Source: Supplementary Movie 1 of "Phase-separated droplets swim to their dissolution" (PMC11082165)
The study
The authors make cell-free model condensates by mixing bovine serum albumin (BSA) with the polymer PEG 4k, which separates into BSA-rich droplets in a BSA-poor dilute phase. They test how chemical activity in and around droplets affects their physical behaviour. There are no cells.

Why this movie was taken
It introduces the system and shows chemically active droplets. The droplets contain the enzyme urease; injected dilute phase carrying urea starts the reaction (urea to ammonia and carbon dioxide). They sit on a PEGDA 12k gel coating, to which they adhere very little. Red should be Rhodamine-B, which concentrates in droplets; green should be 0.2 µm fluorescent particles added to show internal flow. Microscopy is confocal. The file opens with a title card and includes material defining the system, then several experimental clips; the exact layout of the middle is unsure. The last clip is labelled enzyme 1.2 µM overall, urea 100 mM, with a 40 µm scale bar and a printed clock reading 03m10s at the end; magnification and clock may differ between clips.

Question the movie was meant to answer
How do enzyme-loaded droplets, and the material inside them, behave over time when substrate is present and surface adhesion is low?

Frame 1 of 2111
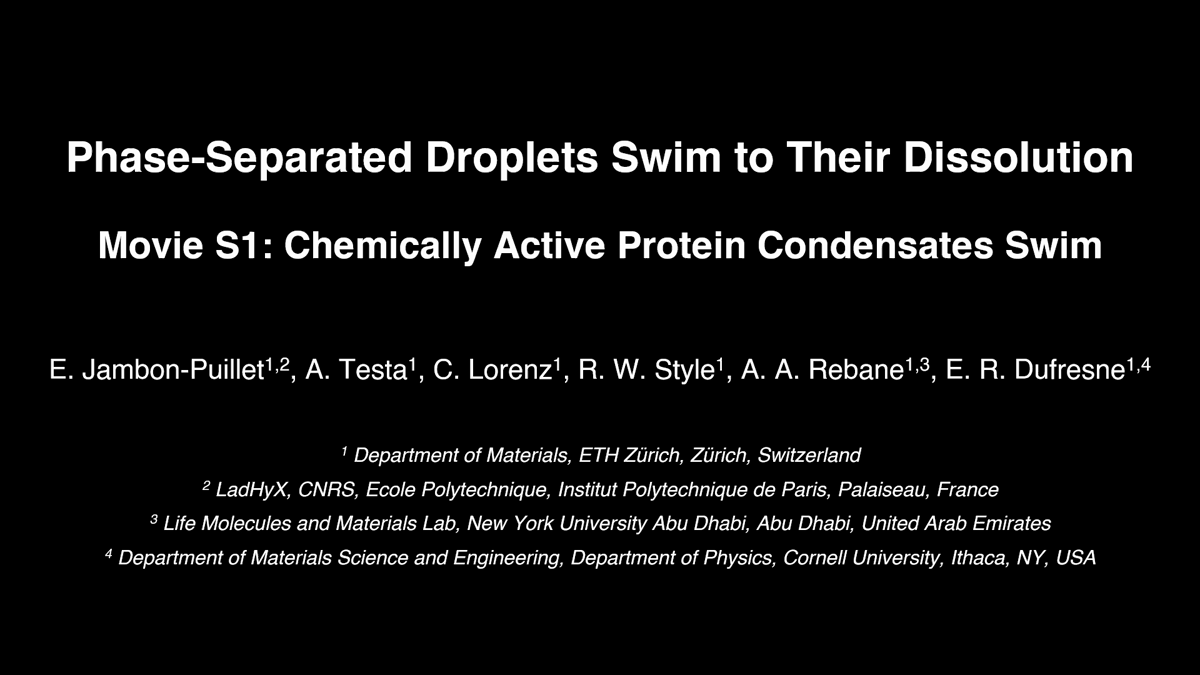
The system is a cell-free model of a protein condensate. BSA, crowded by PEG 4k, separates into BSA-rich droplets surrounded by a BSA-poor, PEG-containing phase, much as some proteins in cells gather into membraneless bodies. With no membrane, small molecules can cross the droplet boundary, and interfacial tension keeps a free droplet round. Urease held in the droplets makes them chemically active: urea arriving from the dilute phase is hydrolysed to ammonia and carbon dioxide, which in urease systems generally raises pH and ion content. Both could alter BSA's charge, and so its tendency to stay condensed and the tension at the interface. If products or urea become uneven around a droplet, for instance because of neighbours, tension could differ along its surface and drive Marangoni flow inside and out. That is a possibility to test, not yet a finding. The weakly adhesive PEGDA gel should leave droplets free to move, while Rhodamine-B reports the droplet body and the 0.2 µm particles its internal flow.

No droplet is visible yet, so the state of the reaction is unknown. This title card announces that the condensates swim and dissolve, which is the authors' conclusion; the clips must show whether motion and shrinkage accompany internal flow.

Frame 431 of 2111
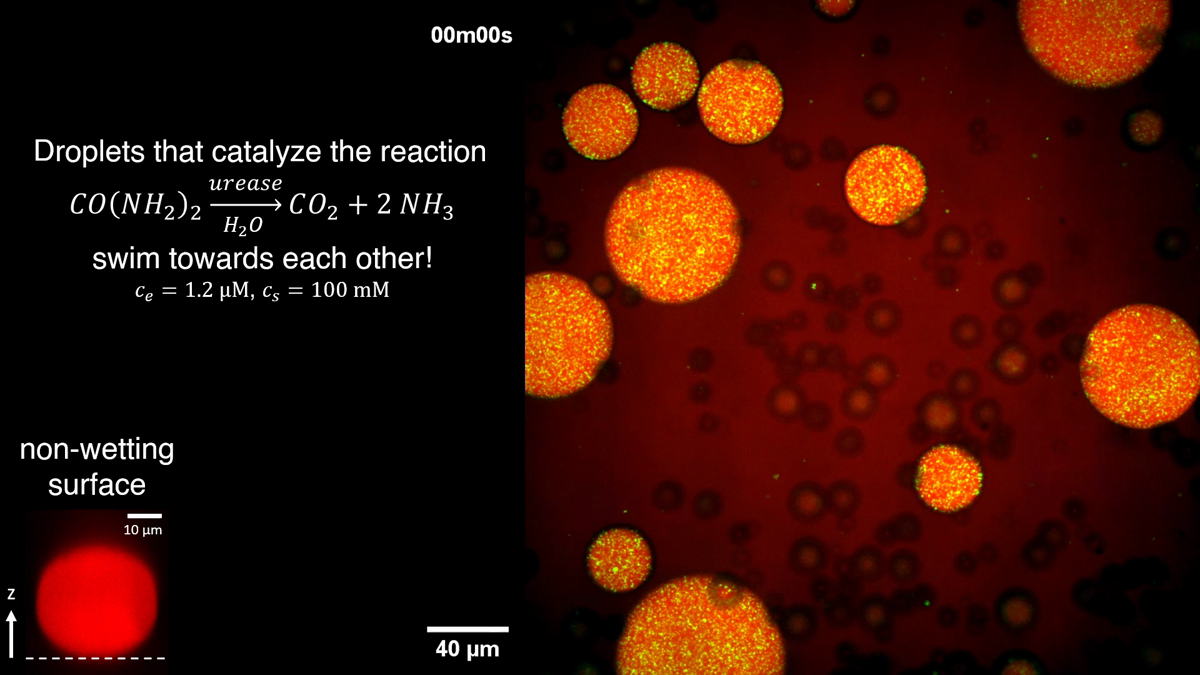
The droplets are now in place at the start of the urea clip, clock 00m00s. PEG acts as a depletant: excluded from the gaps between BSA molecules, it gains free volume when the proteins pack together, and urease is taken up with them. The dense phase holds Rhodamine-B and nearly all the 0.2 µm particles, so the particles can serve as tracers of internal flow; they are spread through each droplet with no obvious pattern yet.

The droplets are round, roughly 30 to 85 µm across in this plane, and the side view shows one nearly spherical on the non-wetting gel. Tension is therefore dominating shape, and little contact should resist movement. Many smaller droplets lie out of focus, probably resting lower on the gel.

Three droplets are already close together but separate, while others are isolated. If each makes products, the crowded ones would face uneven chemistry, a possible cue for directed motion. The caption says they approach each other; this still frame cannot show it.

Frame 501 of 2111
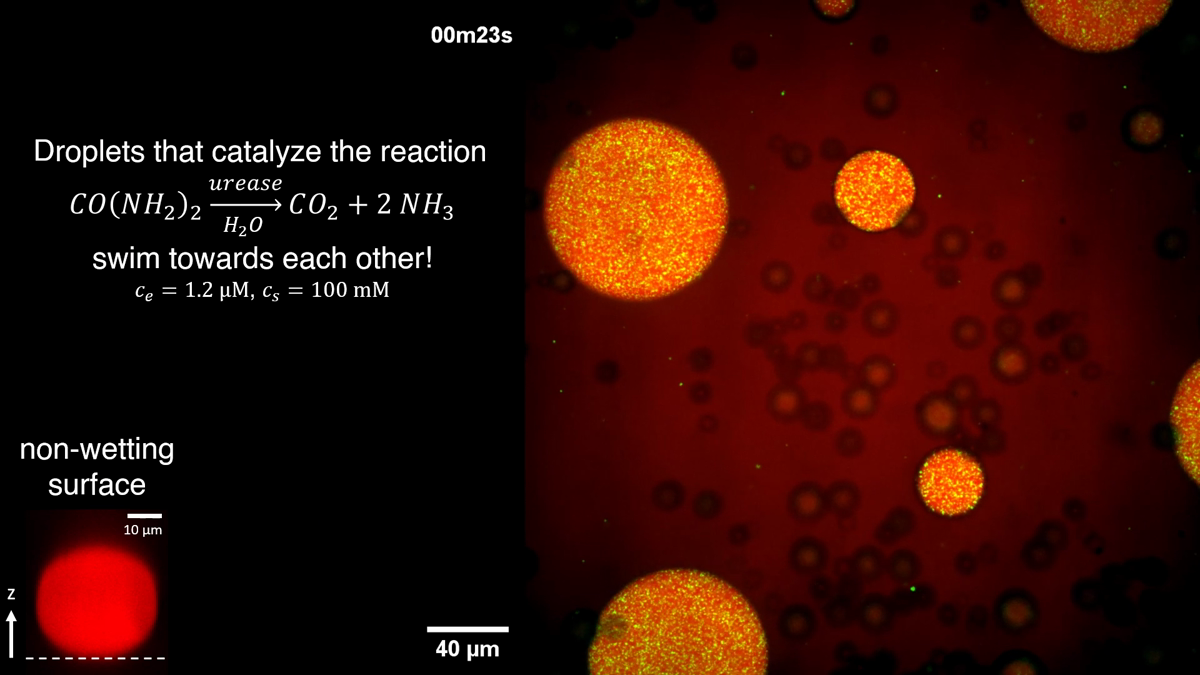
The droplets are closing on their neighbours and coalescing, so they are fully liquid, and at these sizes their interfaces offer little barrier to fusion. Within 15 s the upper-left cluster of five has joined one after another into a single droplet, round again by 19 s. A small droplet near the lower edge has also been absorbed by its large neighbour. Each fusion passes through a dumbbell or pear shape as interfacial tension drives the fluid together. Particle streaks along the long axis show that flow; the tracer fringes at retracting ends probably reflect sequential channel imaging rather than surface enrichment.

The cluster's two largest droplets narrowed a visible gap before fusing, while two isolated droplets shifted only a few micrometres. This fits motion guided by neighbours, perhaps through overlapping product gradients and Marangoni flow, but an enzyme-free control is needed. A droplet at the right edge first crept outward, then at about 12 s snapped out of view trailing the same tracer fringe as the retracting ends, so it has probably fused with an unseen partner.

The final diameter, about 89 µm, roughly matches the five combined volumes, so dissolution is not yet evident.

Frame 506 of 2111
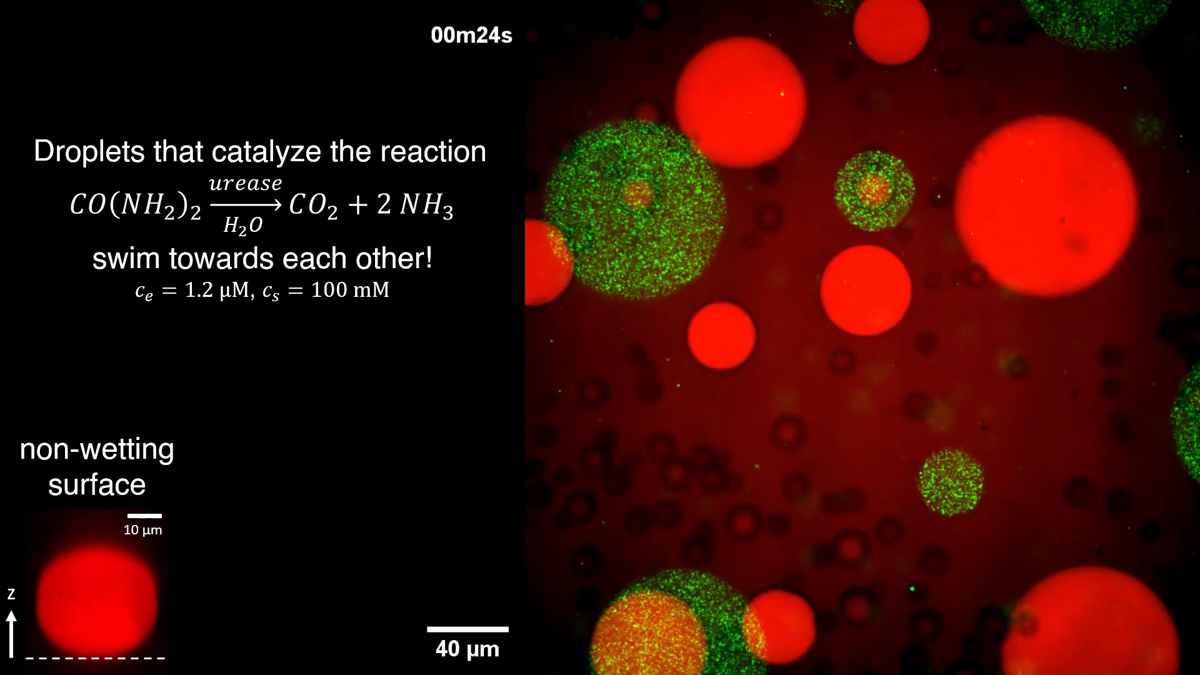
The droplets did not shed their Rhodamine-B or unmix from their particles in this second. The two channels were taken sequentially, and the stage moved between them. The dye channel repeats the large fused droplet and its big neighbour near the lower edge with the same sizes and spacing, both displaced by about 200 µm. The particle channel still shows the old field. The apparent dye-filled discs inside particle-filled droplets are therefore superimposed fields, not engulfment or a new inner phase. This also supports sequential imaging as the source of the earlier tracer fringes.

The fused droplet keeps its roughly 89 µm diameter and round outline, so no dissolution is detectable at 24 s. The shift reveals several round droplets, about 30 to 65 µm across, beyond its former side of the field, the nearest roughly 30 µm away edge to edge. It therefore has nearby unfused neighbours, whose reaction products could probably still bias its motion. Any approach between them must be judged once both channels show the same field.

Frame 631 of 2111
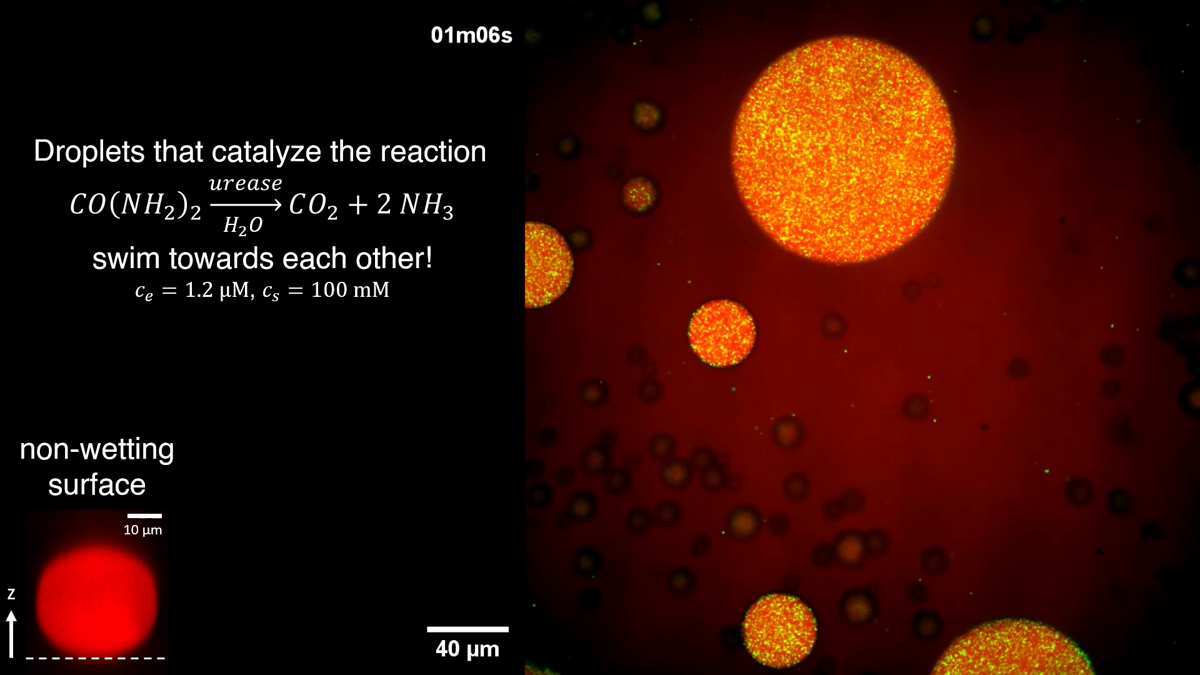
The large droplet keeps migrating and growing by fusion, now with both channels on the same field. It and its 45 µm neighbour both moved, narrowing a gap of about 30 µm to 13 µm in 8 s, and fused by 38 s; a 17 µm droplet joined by 45 s. The product then travelled about 30 µm in 10 s, while a 61 µm neighbour, speeding up as the gap narrowed, came about 14 µm to meet it; that droplet and a smaller one beside it fused with the product from 57 s. Particles streaked along the fusing body at 58 s, and it was round, about 110 µm across, by 66 s.

Smaller isolated droplets stayed almost fixed, arguing against stage drift or bulk flow. Attraction is therefore mutual, though the largest body moved most. Size could matter because the flow driven by a given chemical gradient depends on droplet radius, but in similar urease droplets bulk diffusiophoretic flow, favoured in larger droplets, is a rival to Marangoni flow (PMC8560906). Two droplets at the lower edge also shifted outward, bypassing a nearly stationary 36 µm one; at about 1m01s one of them snapped away with a tracer fringe, probably fusing with an unseen partner.

The combined volumes predict roughly 105 µm, so dissolution remains undetectable.

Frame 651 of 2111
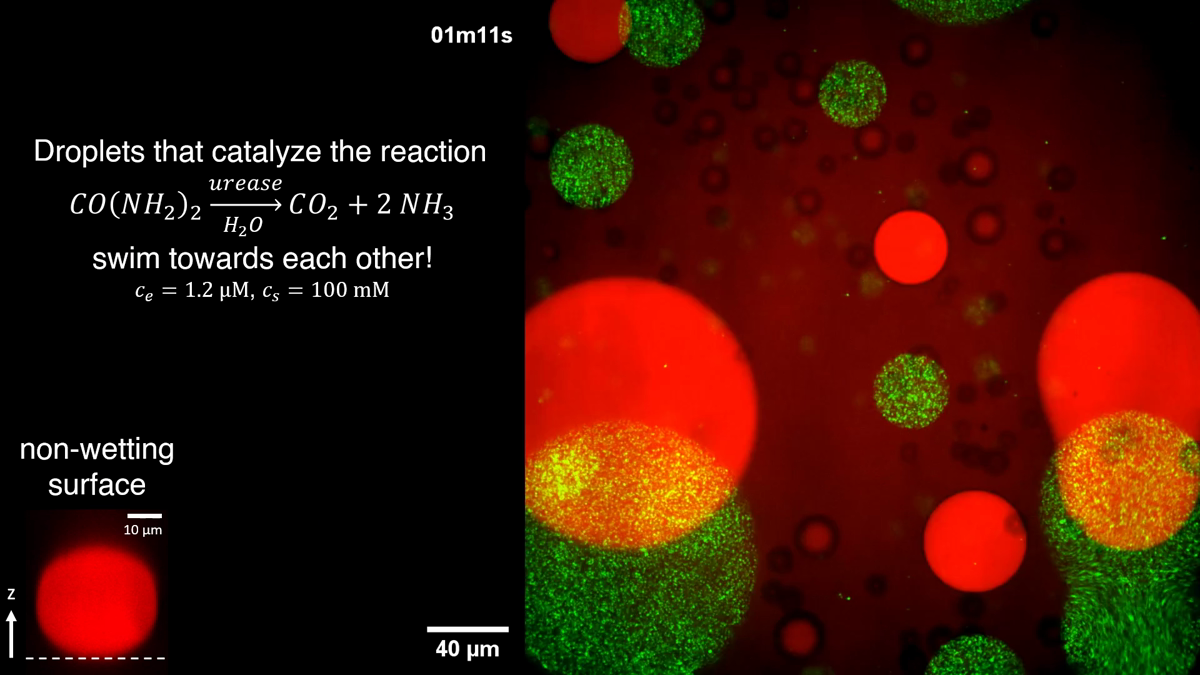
The droplets are pulling together from both sides, and the stage move settles an earlier guess: the droplet that had moved outward at the lower edge was heading for a hidden partner. Against an unmoved 36 µm droplet, it (about 88 µm across) and its roughly 70 µm partner each advanced about 5 µm in opposite directions, closing the gap from about 12 to 2 µm within 2 s. Shared drift cannot produce that.

Before visible contact, particles streaked along the axis joining the pair while small neighbours showed no streaks. Each droplet is therefore flowing internally, as Marangoni propulsion by uneven products would predict, although squeezing of the thin intervening film could contribute. By 1m11s the tracer channel shows a dumbbell with streaks through its neck, so they have fused.

Two stage moves again superimpose fields; sideways streaks shared by all droplets at 1m10s are probably motion blur. A particle-rich patch in the largest droplet may mark incomplete mixing after an unseen fusion. Dissolution remains undetectable.

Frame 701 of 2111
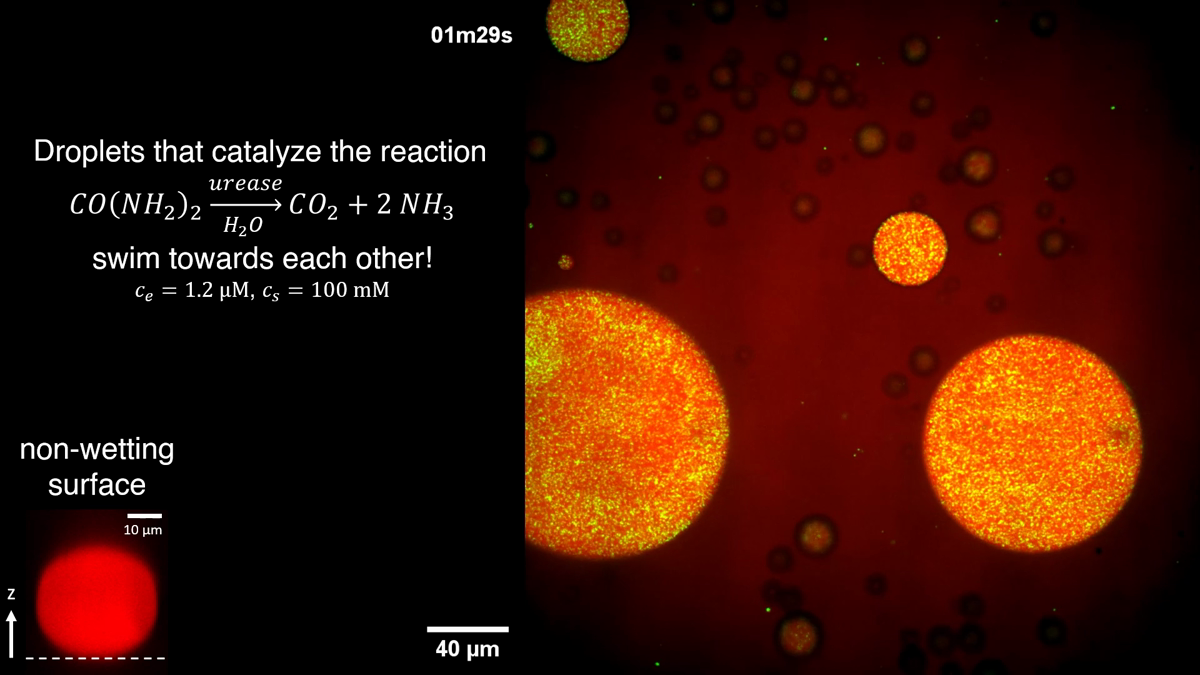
The droplets keep hunting down neighbours, and the larger partner does most of the travelling. The pair fused at 1m11s rounds into a 101 µm body, as their volumes predict. By 1m18s it moves about 15 µm to meet a 50 µm droplet that shifts only about 4 µm, closing a 16 µm gap; some displacement may come from shape relaxation. They fuse by 1m21s, with particle streaks at the junction, and are round by 1m23s.

The product then glides at about 2 µm/s toward the 132 µm droplet, which slowly retreats, possibly toward an unseen partner. The 36 µm droplet stays put, and dark spots hold position as the big droplet slides over them, probably tiny droplets on the gel. This rules out drift and fits size-dependent Marangoni propulsion with little adhesion.

The particle-rich patch travels with its droplet and stays sharp-edged, so stirring there is probably weak, or it is a droplet trapped above or below. At about 106 µm against 105 µm predicted, the fused droplet shows no dissolution.

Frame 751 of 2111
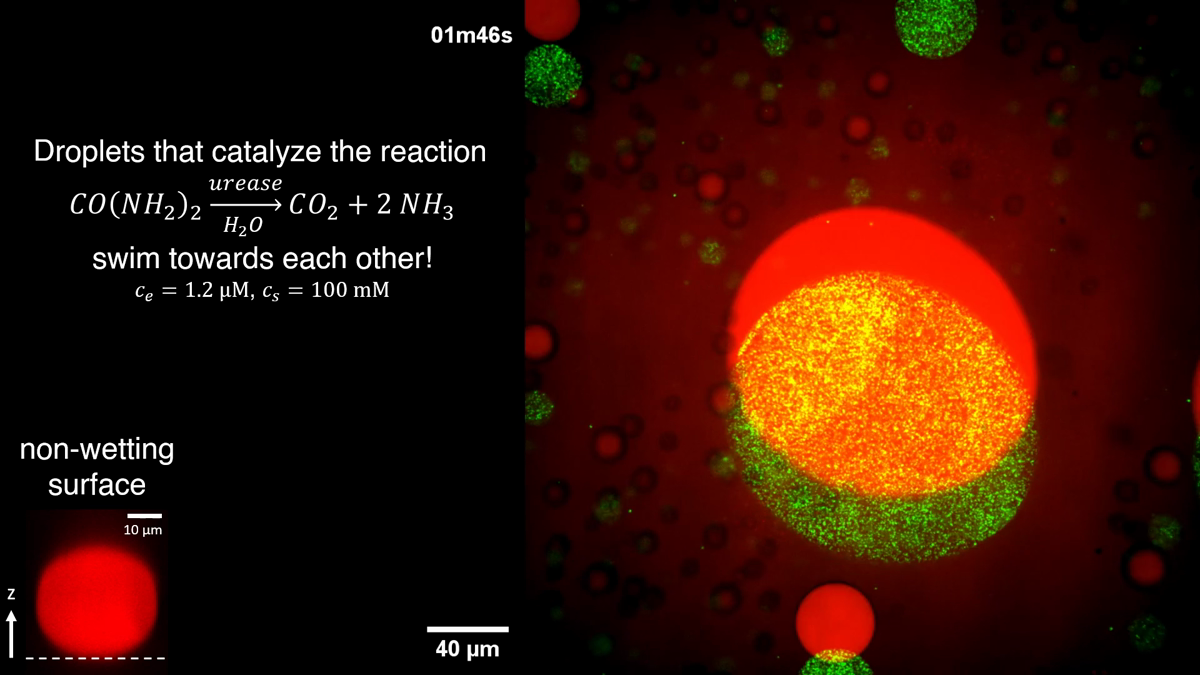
The large droplet's slow retreat now has a cause: it was being drawn toward a partner outside the earlier view. Against stationary small droplets, this 62 µm partner advances roughly 9 µm while the larger body shifts only 3 to 4 µm, and they meet by about 1m36s. Here the smaller partner travels further, so my earlier rule that larger droplets move most is not general; mutual attraction, perhaps through overlapping product fields, fits better. Streaks inside the partner lie along its path, consistent with internal flow, though translation blur contributes.

The larger body is already oval and stretches further toward its partner before they touch, its long axis growing from about 142 to 148 µm while the short axis stays near 126 µm. The attraction can thus deform a droplet against its own tension. A droplet of about 24 µm hardly moves until the fusing body touches it, and it is absorbed too; the body is still slightly oval at 1m43s. The particle-rich patch is stretched into a diagonal band beside the incoming fluid, favouring poorly mixed liquid inside over a droplet trapped above or below.

At 1m46s, the offset dye and tracer outlines are again a stage move between channels. The droplet averages about 145 µm, so no dissolution is detectable.

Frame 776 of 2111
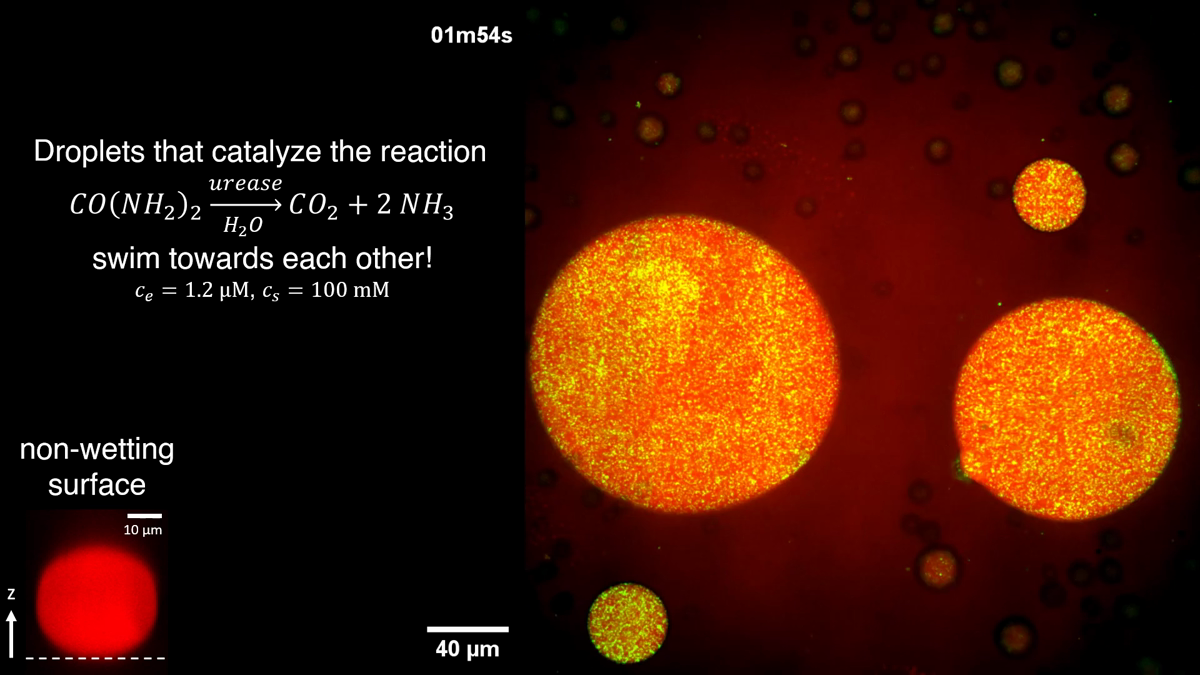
The next pair is attracting across a wide gap, and both partners respond. Measured against the dark spots on the gel, a droplet about 110 µm across travels roughly 13 µm toward the 149 µm one, whose facing edge advances about 5 µm, cutting their separation from about 77 to 60 µm in 7 s. The 35 and 39 µm bystanders stay put against those spots, so bulk drift cannot explain it. This gap rules out squeezing of a thin film as the driver and favours a long-range cue, probably overlapping reaction-product fields. One stray particle in the dilute phase moves several micrometres the opposite way, a slender hint of backflow past a swimming interface.

On its leading side the traveller runs into a roughly 16 µm stationary droplet and is absorbing it at 1m54s, the bulge marking fusion in progress.

The particle-rich patch persists in the larger droplet, so mixing remains slow. Shared streaks at 1m52s are stage blur, and the traveller's dark smudge stays fixed in the image, so it is probably not a vacuole. Sizes show no dissolution.

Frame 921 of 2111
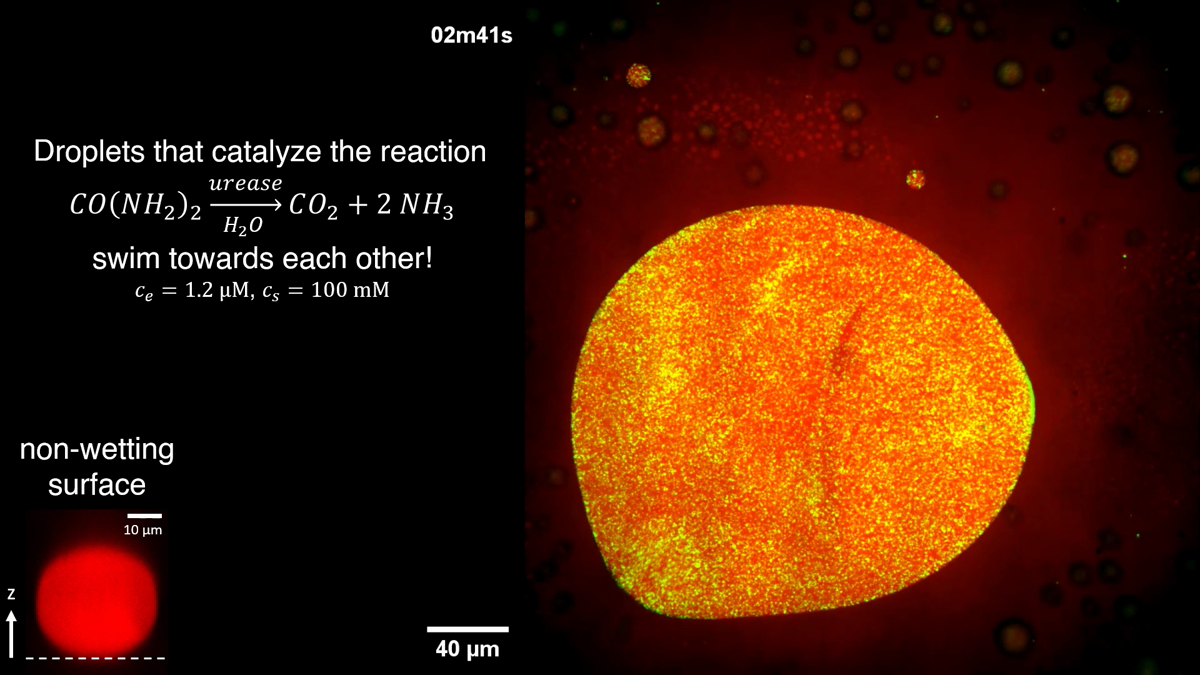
The two large droplets are pressing together before they can merge: their gap falls from about 56 to 25 µm in 8 s, then a thin film of dilute phase separates flattened faces from about 2m10s to 2m25s. Their deformation before fusion points to a sustained drive. The smaller bulges into the larger, as its higher Laplace pressure predicts. The persistent film shows that broad faces drain slowly, unlike the quick fusions of smaller droplets. By 2m33s the rims have joined, trapping film inside, and remnants persist at 2m41s.

The body also absorbs both bystanders; one leaves particle swirls, the other a particle-rich lower corner, so mixing lags fusion. It is still pointed at 2m41s, reflecting its size, continued flow or lowered tension; in similar urease droplets tension falls from about 40 to 23 µN/m as pH rises from 7.6 to 8.2 (PMC8560906). Before merging, the larger droplet's section already widens along both axes, from about 147 to 160 µm on average, without visible fusion. The final section spans about 226 by 203 µm, well above the 168 µm sphere predicted, so the liquid is probably flattening on the gel, though swelling or unseen fusion remain possible. None of this is shrinkage.

Fine dye-rich specks become clear beyond the upper edge, possibly newly condensed microdroplets or residue.

